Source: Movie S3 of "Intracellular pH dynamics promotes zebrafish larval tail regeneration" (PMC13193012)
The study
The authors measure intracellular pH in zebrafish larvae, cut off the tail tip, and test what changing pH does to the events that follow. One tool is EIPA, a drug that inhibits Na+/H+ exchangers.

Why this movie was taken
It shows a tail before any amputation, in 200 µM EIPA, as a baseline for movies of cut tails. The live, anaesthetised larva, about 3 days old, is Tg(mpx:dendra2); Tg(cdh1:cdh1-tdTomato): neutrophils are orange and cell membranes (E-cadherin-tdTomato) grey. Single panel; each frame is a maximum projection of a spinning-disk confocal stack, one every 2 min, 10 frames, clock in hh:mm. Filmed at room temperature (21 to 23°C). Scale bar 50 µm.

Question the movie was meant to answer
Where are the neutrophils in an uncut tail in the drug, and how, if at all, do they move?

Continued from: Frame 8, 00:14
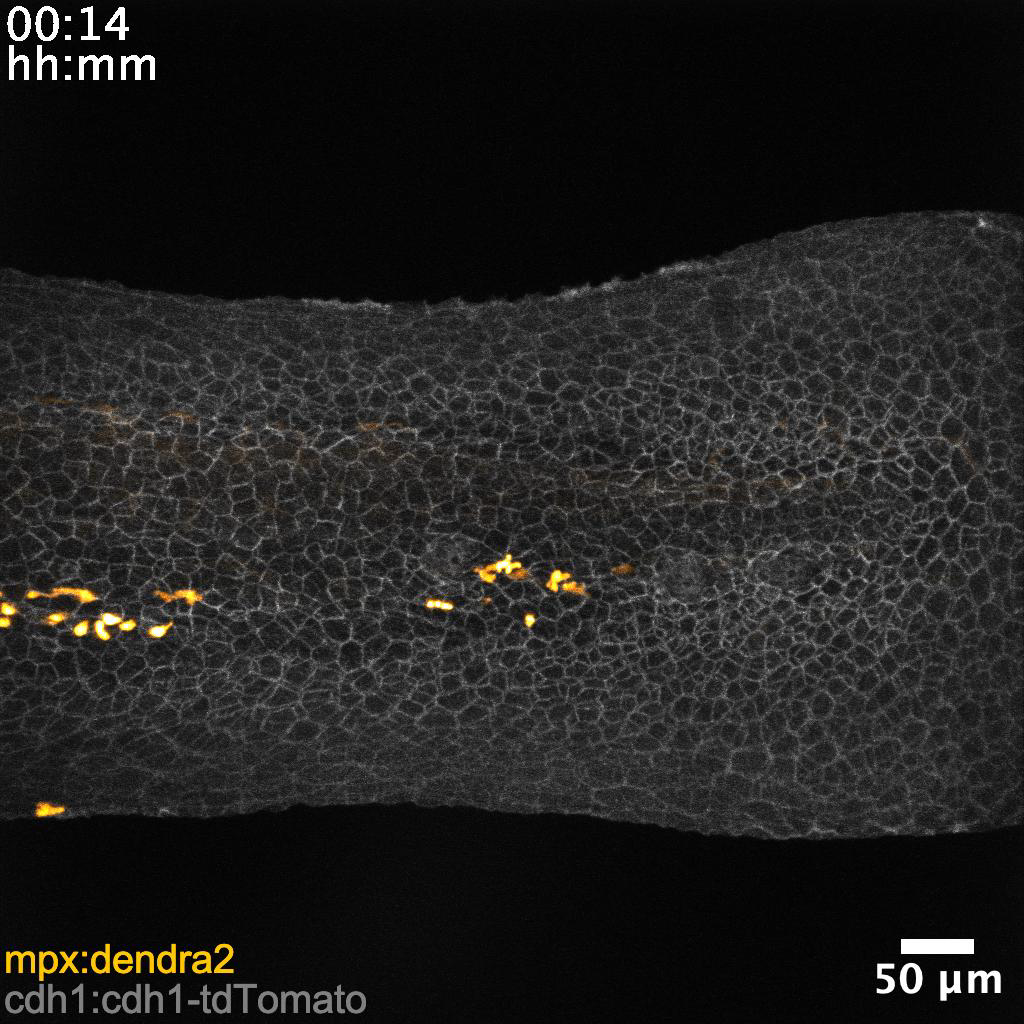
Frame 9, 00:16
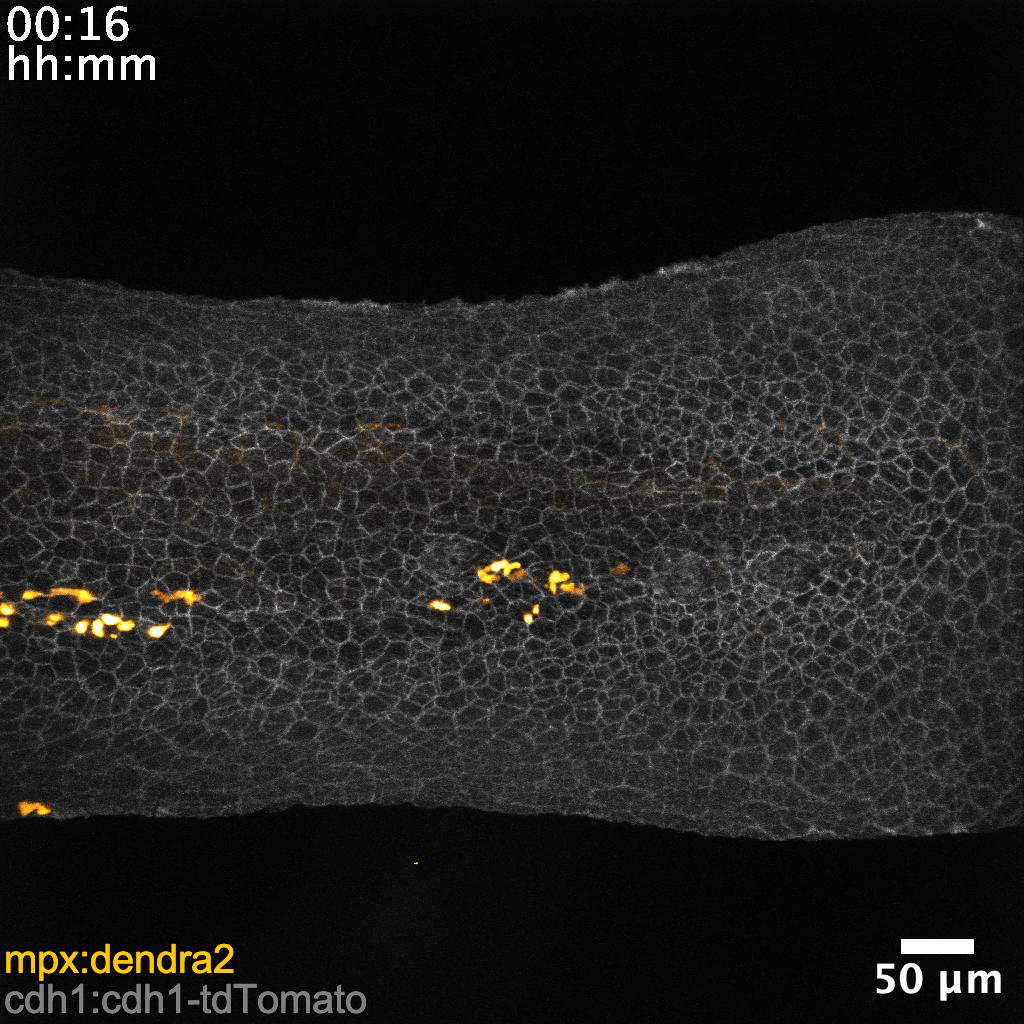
The lone fin-fold neutrophil picks up speed again, as expected after bringing up its rear. Its front advances about 12 µm trunkward and its tail 9 to 10 µm, so the body travels roughly 10 µm, about 5 µm/min after allowing for drift. It has stretched slightly, from about 19 to 22 µm, with a notch between a broad front and a trailing lobe. Probably new actin-driven protrusion now slightly outpaces rear contraction. Recovery of speed in the drug argues against the previous slowing being progressive inhibition.

The neutrophil trunkward of the tailward group shortens further, to about 15 µm, drawing in both ends. Its beads merge into one smoother body, which favours a single lobed cell over several apposed ones. Nearby, the small ventral cell extends several µm toward the main cluster.

In the presumed niche, cell bodies stay put; a small spot beside the curved cell may be a process or a cell part entering the imaged depth. The epidermis remains unbroken, with no collective advance.

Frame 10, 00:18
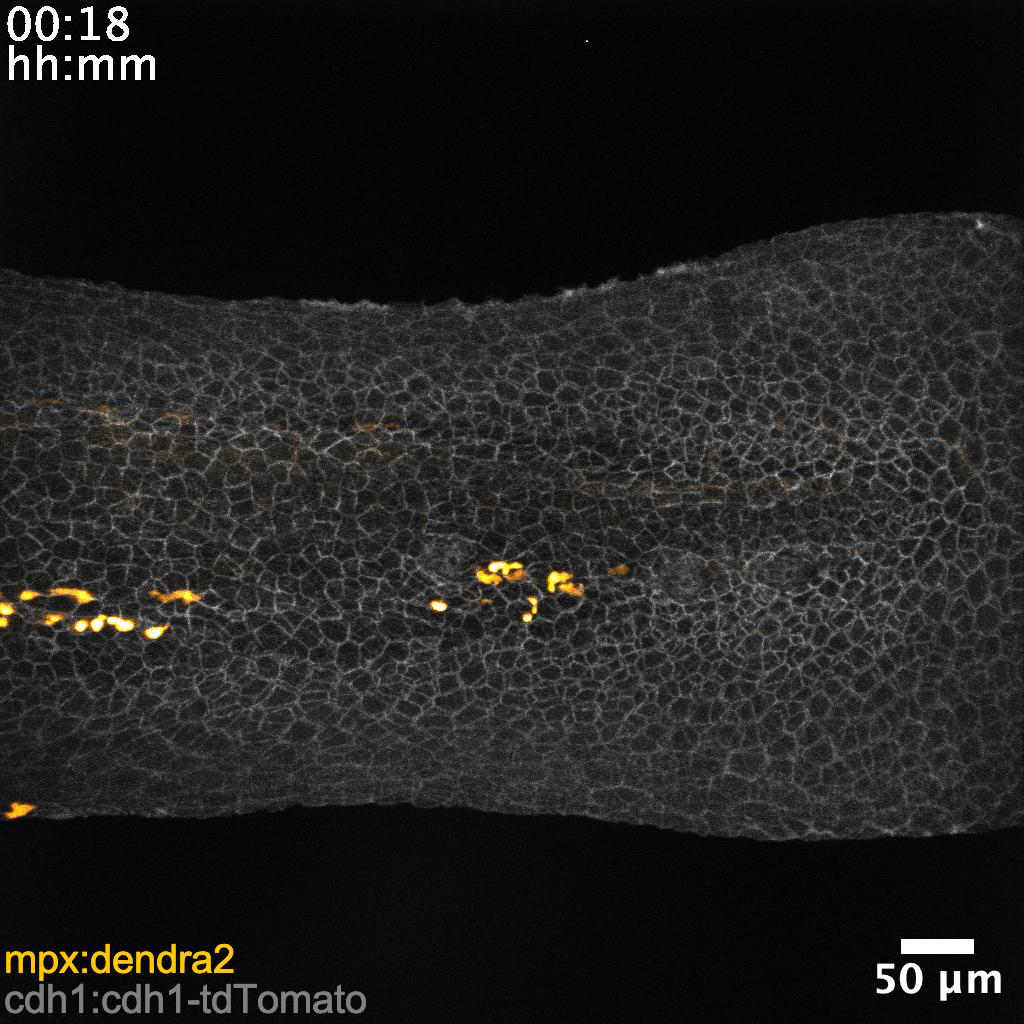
The lone fin-fold neutrophil keeps its trunkward course to the end of the movie at about 4.5 µm/min. Its tail advances 10 to 12 µm and its front about 8 µm, so the cell shortens by a few µm, probably as rear contraction catches up with the last protrusion. Its notch has filled, leaving a spindle whose narrow leading tip points along the margin. Over 18 min in the drug it has travelled roughly 80 µm without reversing.

In the presumed niche, the bridge in the upper row fades and leaves two bodies close to where they stood at the start. They are therefore most likely two neighbours that touched and parted, not one cell extending and retracting. A compact crowded cell flattens until it abuts the next, but none leaves. The neutrophil trunkward of the tailward group rounds up to 12 or 13 µm, completing its retraction, while the small ventral cell becomes a chain of about 17 µm reaching toward the cluster.

Without a wound, then, most neutrophils reshape or shuffle in place, few travel, and none heads for the tail tip; whether EIPA alters this needs the DMSO tail.

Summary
The intact, EPIA-free wording aside, this EIPA-treated tail keeps most of its neutrophils in place beneath an unbroken epidermis, while each cell keeps remodelling its shape. E-cadherin-tdTomato outlines a continuous sheet throughout, so no breach provides a wound signal. The crowded group, probably in the caudal haematopoietic tissue, holds position from 00:00 to 00:18 apart from slow tissue drift (12 µm in all), although two upper-row neighbours touch at 00:08 to 00:10 and have parted by 00:18. The smaller tailward group extends and retracts protrusions without leaving, and its brightest body shifts about 10 µm dorsally between 00:08 and 00:14; one neutrophil beside it stretches by 00:12 and is rounded by 00:18. Few cells travel. The elongated cell dorsal to the crowded group has left the field by 00:06, and a small cell is lost at 00:02, perhaps carried by blood. The fin-fold neutrophil crawls trunkward along the margin throughout, about 80 µm after allowing for drift. Its speed swings from about 3 µm/min (00:04) to 7 or more (00:06 to 00:08), back to 3 (00:10 to 00:14), then 4.5, probably through alternating front protrusion and rear contraction.

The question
In this tail, neutrophils sit mainly in the crowded axial group and the tailward group, with one near the ventral fin margin (00:00). Most reshape or shuffle in place (compare 00:00, 00:10 and 00:18). One clearly migrates, trunkward at roughly 4 to 5 µm/min on average (00:00 to 00:18), and none advances toward the tail tip. The movie answers clearly where the cells are and how they move over 18 min in one larva. It answers only partly for the drug: EIPA did not abolish motility or persistence. In the companion DMSO tail (Movie S1), neutrophils are strung out along the axis and move more, typically 2 to 3 µm per 2 min against under 1 µm here. That hints at lower motility in the drug, but it is one larva each, with different shares of crowded, niche-like cells, and the treatment is inferred. In human neutrophils NHE1 inhibition limits speed but not persistence (PMC10245588). Cells entering or leaving between frames remain unresolved.

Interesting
First, the fin-fold neutrophil follows the margin without reversing. The fin edge may guide it physically, or a chemical cue may draw it trunkward. The persistence is clear, the cause a guess from one cell. Tracking many margin and interior cells in DMSO and EIPA, with matrix labelled, would test this.

Second, the tailward neutrophils lie near rounded epidermal patches that may be lateral-line neuromasts. They could be responding to local stress there, or lodged in a nearby vessel. The proximity is visible, but the identity and link are uncertain. Hair-cell, cell-death and vessel markers, with and without EIPA, would help.

Third, the fin-fold cell's speed swings with its shape, including a two-lobed front at 00:08. Competing protrusions and delayed rear contraction could explain this; I am moderately confident. Imaging neutrophil actin, myosin and intracellular pH every few seconds would test it and show whether EIPA acidifies the cell.

